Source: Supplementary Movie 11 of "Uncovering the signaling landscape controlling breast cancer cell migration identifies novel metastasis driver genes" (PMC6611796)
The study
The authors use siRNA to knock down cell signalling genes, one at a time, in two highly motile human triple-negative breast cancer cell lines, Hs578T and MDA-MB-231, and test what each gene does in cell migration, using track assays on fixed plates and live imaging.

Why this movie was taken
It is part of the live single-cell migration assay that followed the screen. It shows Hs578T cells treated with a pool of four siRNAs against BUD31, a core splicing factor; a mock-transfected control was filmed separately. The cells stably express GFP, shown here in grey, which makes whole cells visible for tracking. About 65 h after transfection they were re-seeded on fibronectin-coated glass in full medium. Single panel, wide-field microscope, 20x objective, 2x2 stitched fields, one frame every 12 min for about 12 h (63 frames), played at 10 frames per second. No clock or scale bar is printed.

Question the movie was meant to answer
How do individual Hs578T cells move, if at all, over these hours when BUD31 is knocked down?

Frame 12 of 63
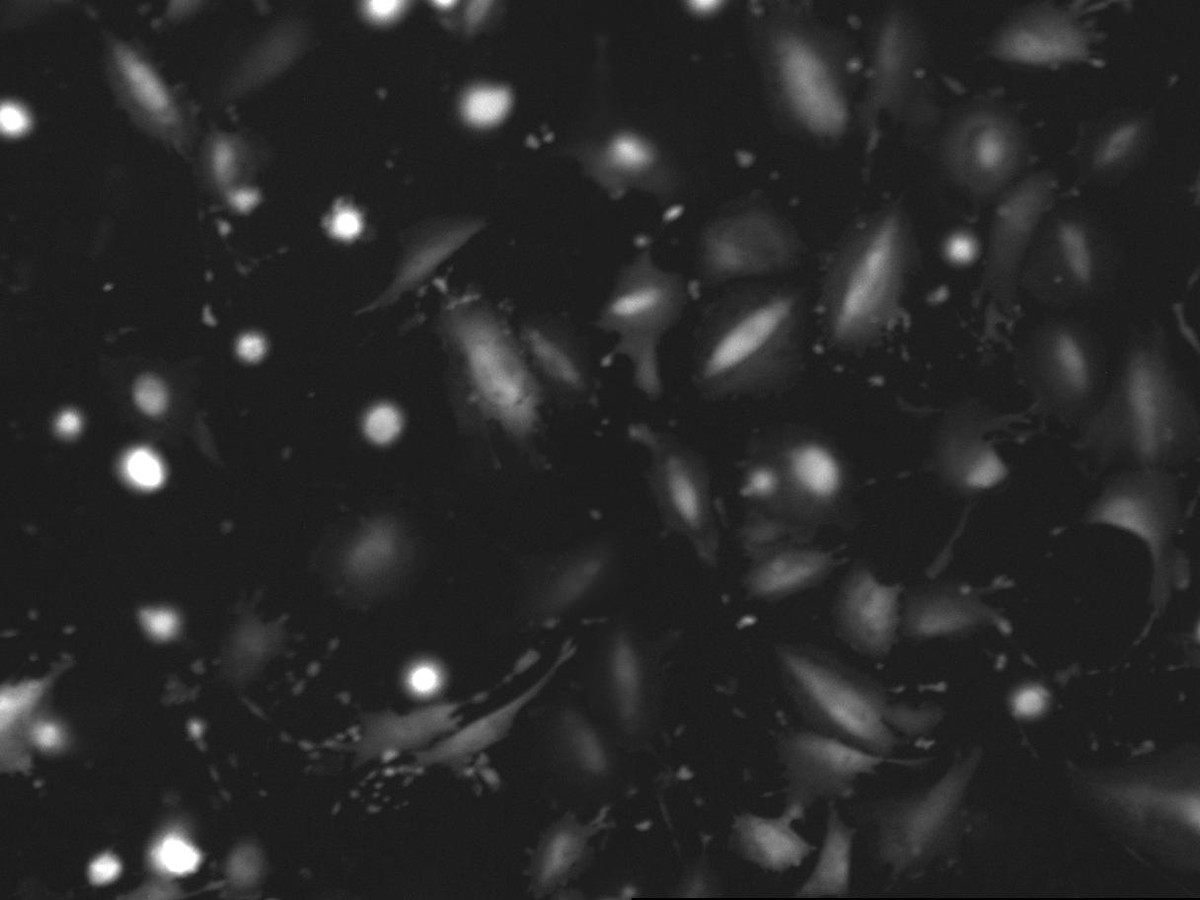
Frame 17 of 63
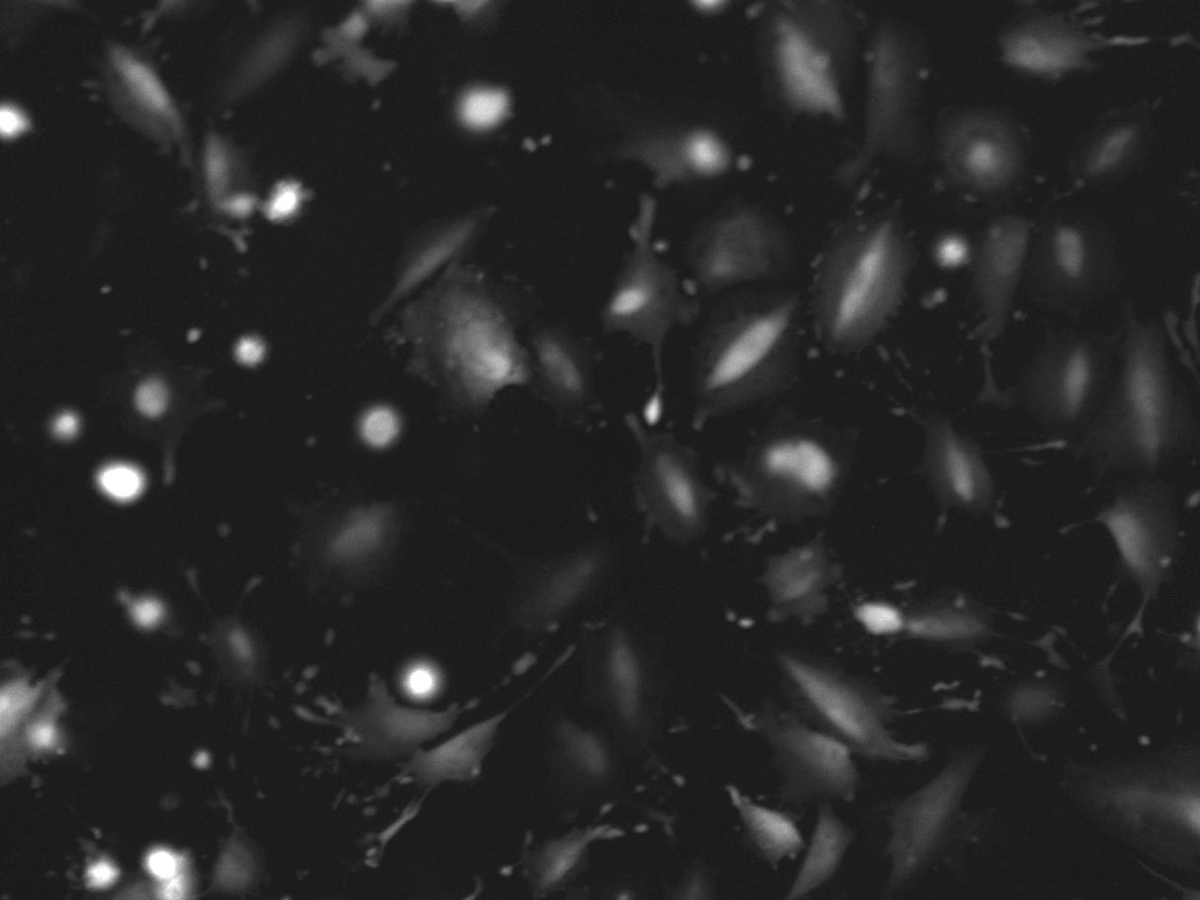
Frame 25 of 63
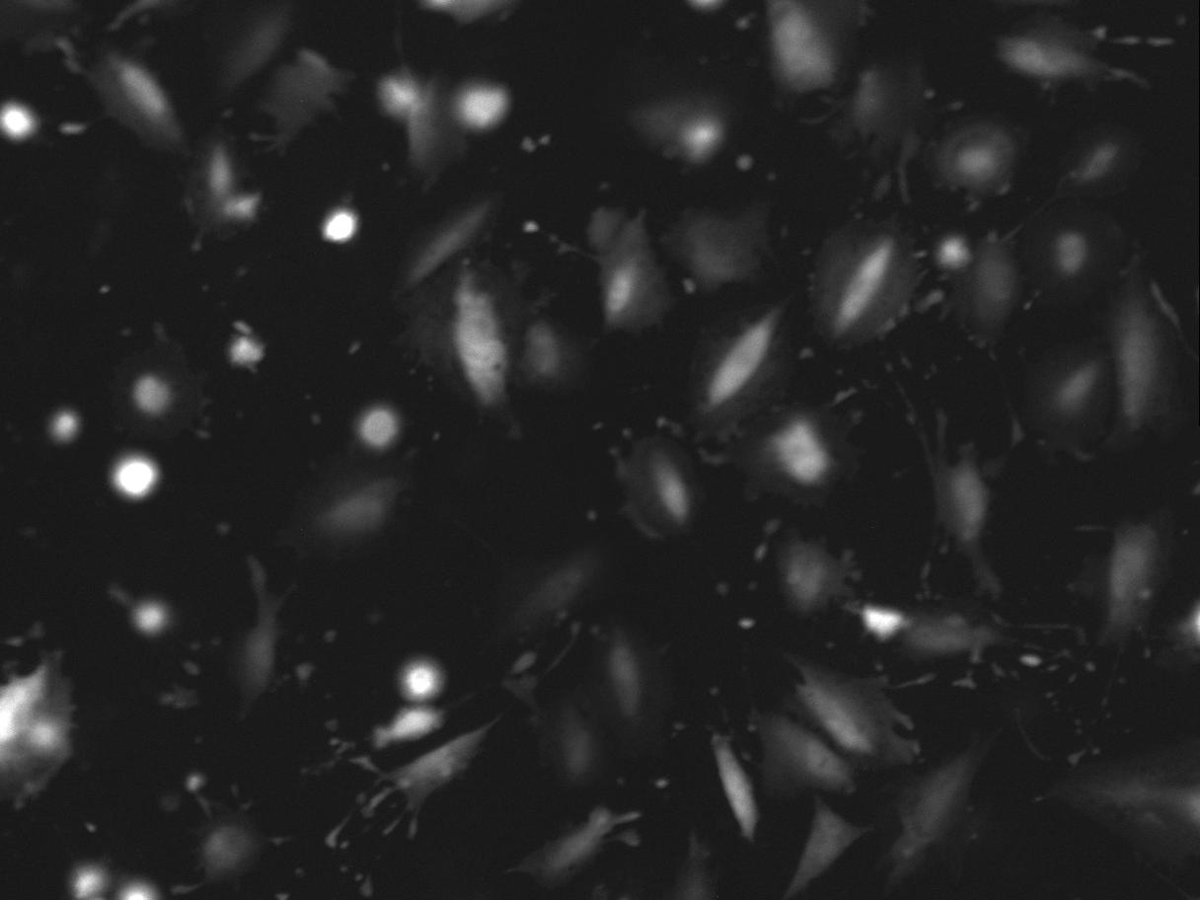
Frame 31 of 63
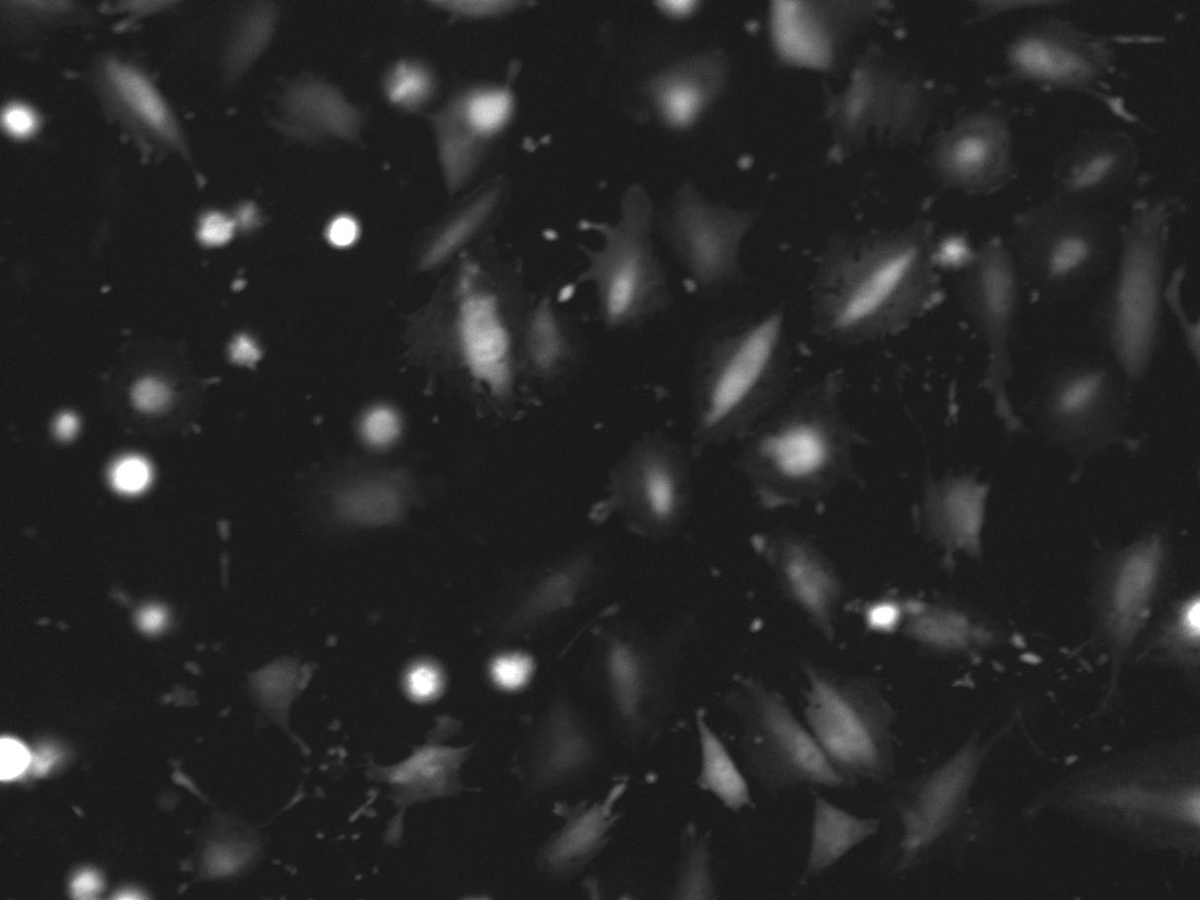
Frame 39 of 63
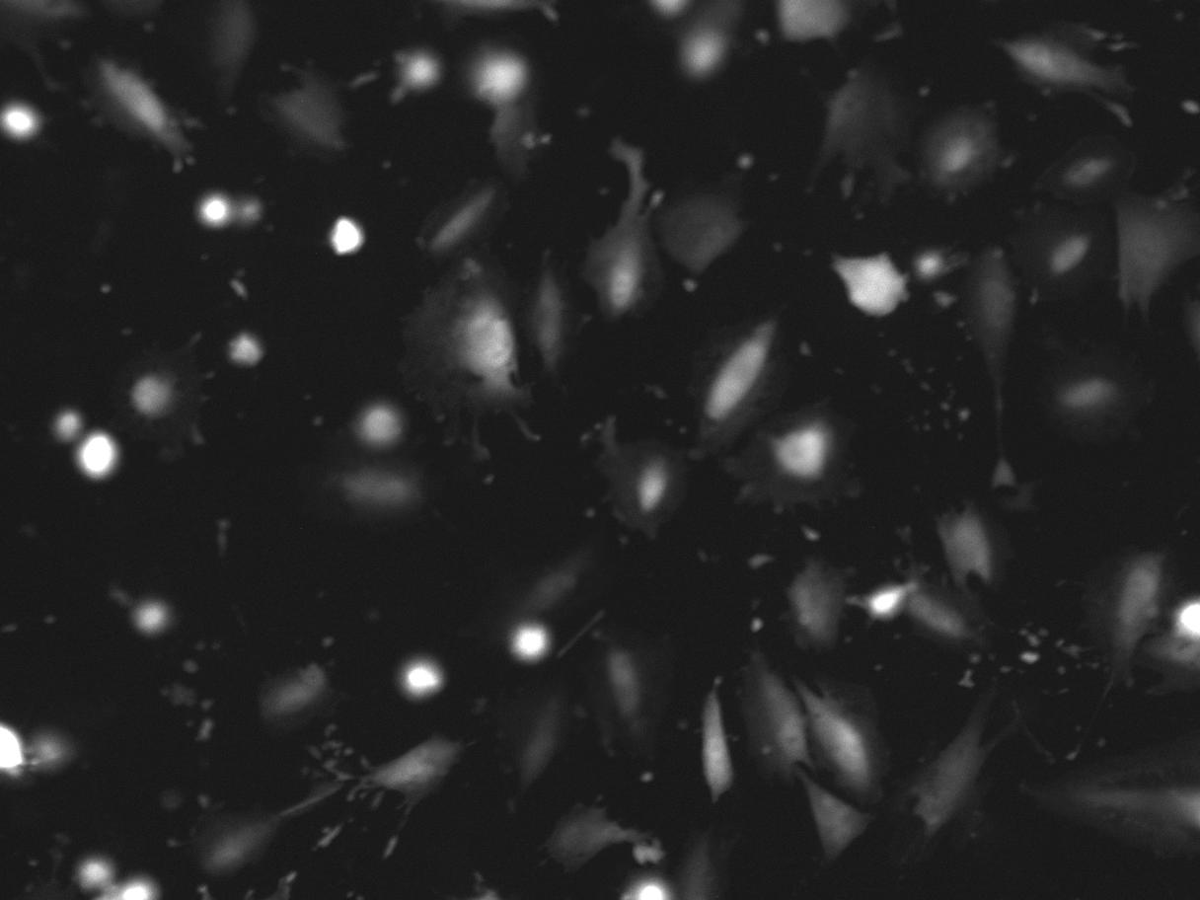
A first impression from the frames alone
A small sphere appears to be taken up by a spread neighbour, and its lump disappears over about 3 h. Seen: the small sphere stays separate in frames 1-13, touches the bright cell in frame 15, and forms one kidney-shaped body with it in frames 16-18. A lobe persists through frames 20-31, and by about frame 32-36 the body is one smooth mass. The sphere does not visibly come back out. Notes 3 records only the merging outlines. Inference: this could be clearance of a dying neighbour (efferocytosis), entosis-like internalisation, or fusion. If common, uptake would hide part of the knockdown deaths from counts. The sphere could instead sit on top of the cell, or have been a lobe of the same cell from the start.

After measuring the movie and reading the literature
Small round body merges with a neighbouring cell
In a film of breast cancer cells, one small round body moves over a neighbour's edge and joins its outline without a clear loss of glow, but the flat, one-colour film cannot say whether it was swallowed, fused or simply lay on top.

The tests that would show uptake, z-sections, a second colour and an acid or membrane marker, cannot be run on this film. What follows concerns one pair of bodies.

The encounter is real. In the first hours a small sphere sits at the edge of a bright cell's thin margin, with small processes beside it. A faint bridge appears at frames 9-10. From frame 14 it lies over the margin, the host becomes kidney-shaped, and by frame 17 the dip between the two has risen from about 12 to 124 grey levels, near their peaks. Outlines therefore merge in about 36 minutes. The lump takes longer to fade: by eye lobes last to about frame 30, and there is a single peak in frames 30-59. But second-peak prominence is already within the range of undisturbed cells after frame 17, so this measure is weak. The mass also does not stay featureless: a bright spot stands on its upper right in frames 35-50 and two foci appear at 62-63. No exit is seen, yet persistence of the sphere is not excluded.

The GFP budget shows no clear loss. Host plus sphere hold 255k units at frame 13 and 242k at frame 33; two other cells drift by 7-8% in opposite directions. The precision is poor: earlier sums ranged 229-281k, host alone reached 225k, and the merged body later rose to about 300k. It argues against rapid acid digestion (GFP dims in acid; established knowledge) and sudden lysis, as seen in one mock sphere. Stacking, intact engulfment and fusion all predict the same sum. The bodies had similar brightness, so mixing cannot be read. I favour capture above or below the host (about 45%), with intact engulfment and fusion about 25% each.

One look-alike was found in four other movies, in siBUD31 MDA-MB-231; a siPRPF4B pair is unfinished. None was noticed in mock, but I did not count exhaustively and crowding differs greatly. A role for BUD31 and any hiding of deaths are untested.

Fig. 3 plots speeds and paths, and keyword searches of the text, supplement and review file returned no cell engulfment or fusion. Reviewers raised viability. Engulfment by adherent cancer cells, and spontaneous fusion involving these lines, are in print. One unresolved wide-field case adds little.

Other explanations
1. Engulfment of an intact body (entosis or non-professional phagocytosis), about 25%. For: inward motion, indented host, no exit. Against: no vacuole rim resolved, no clear GFP loss by frame 33. Slow digestion remains possible.
2. Cytoplasmic fusion, or re-absorption of a tethered fragment, about 25%. For: transient bridge at frames 9-10, roughly additive GFP, smooth single peak at 31-34. Against: sphere and host had similar brightness (peaks about 130 and 160), so equalisation cannot be tested; later bright spot.
3. Clearance of a dying neighbour (efferocytosis), under 5%. Against: no blebbing or lysis seen and no abrupt loss of GFP, unlike one dead sphere in mock (frames 27-28). No death marker exists, so this is inference.
4. One cell with two lobes from the start, under 5%. Against: dark gap and 60-82 px spacing in frames 1-7; thin tethers below detection are possible.

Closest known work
Nearest opened: PMC9632905 (passages): chemotherapy-senescent MCF-7 cells overtop and engulf neighbours in live imaging; degradation about 7 h. Same: an adherent cancer cell draws a neighbour over its margin. Differs: two colours, confocal, pHrodo, drug-induced. What is left as new: at most one unresolved look-alike in siBUD31 Hs578T.
- PMC5505699 (passages): entosis among adherent epithelial cells, driven by mitosis; no division seen here.
- PMC7236176 (passages): Hs578T and MDA-MB-231 fuse spontaneously with breast epithelial cells, selected by antibiotics; same lines, no matching film.
- Not opened, abstracts only: PMC3409234, PMC6695441 (engulfment of neighbours, non-professional phagocytosis); PMC9587234 (BUD31 and BCL2L12).

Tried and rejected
- First mass measurement used a wrong sphere seed; redone in a check.
- First reference cells started off target; redone in a check. Cell B is usable only to about frame 37, as a bright mass forms at frame 39.
- Automatic small-body tracks in four movies were too broken to count events, so no rates are claimed.
- Second candidate here, a sphere over a dim cell in frames 42-63, is still resolved at the end and not counted.
- siPRPF4B pair: peaks converge (193 to 133, 115 to 144, frames 59-61) while the sum goes 253k, 257k, 238k: fusion or focus change; film ends.
- Earlier wording that a sphere in siBUD31 MDA-MB-231 lysed is withdrawn: it is gone between frames 41 and 43, by lysis or detachment.

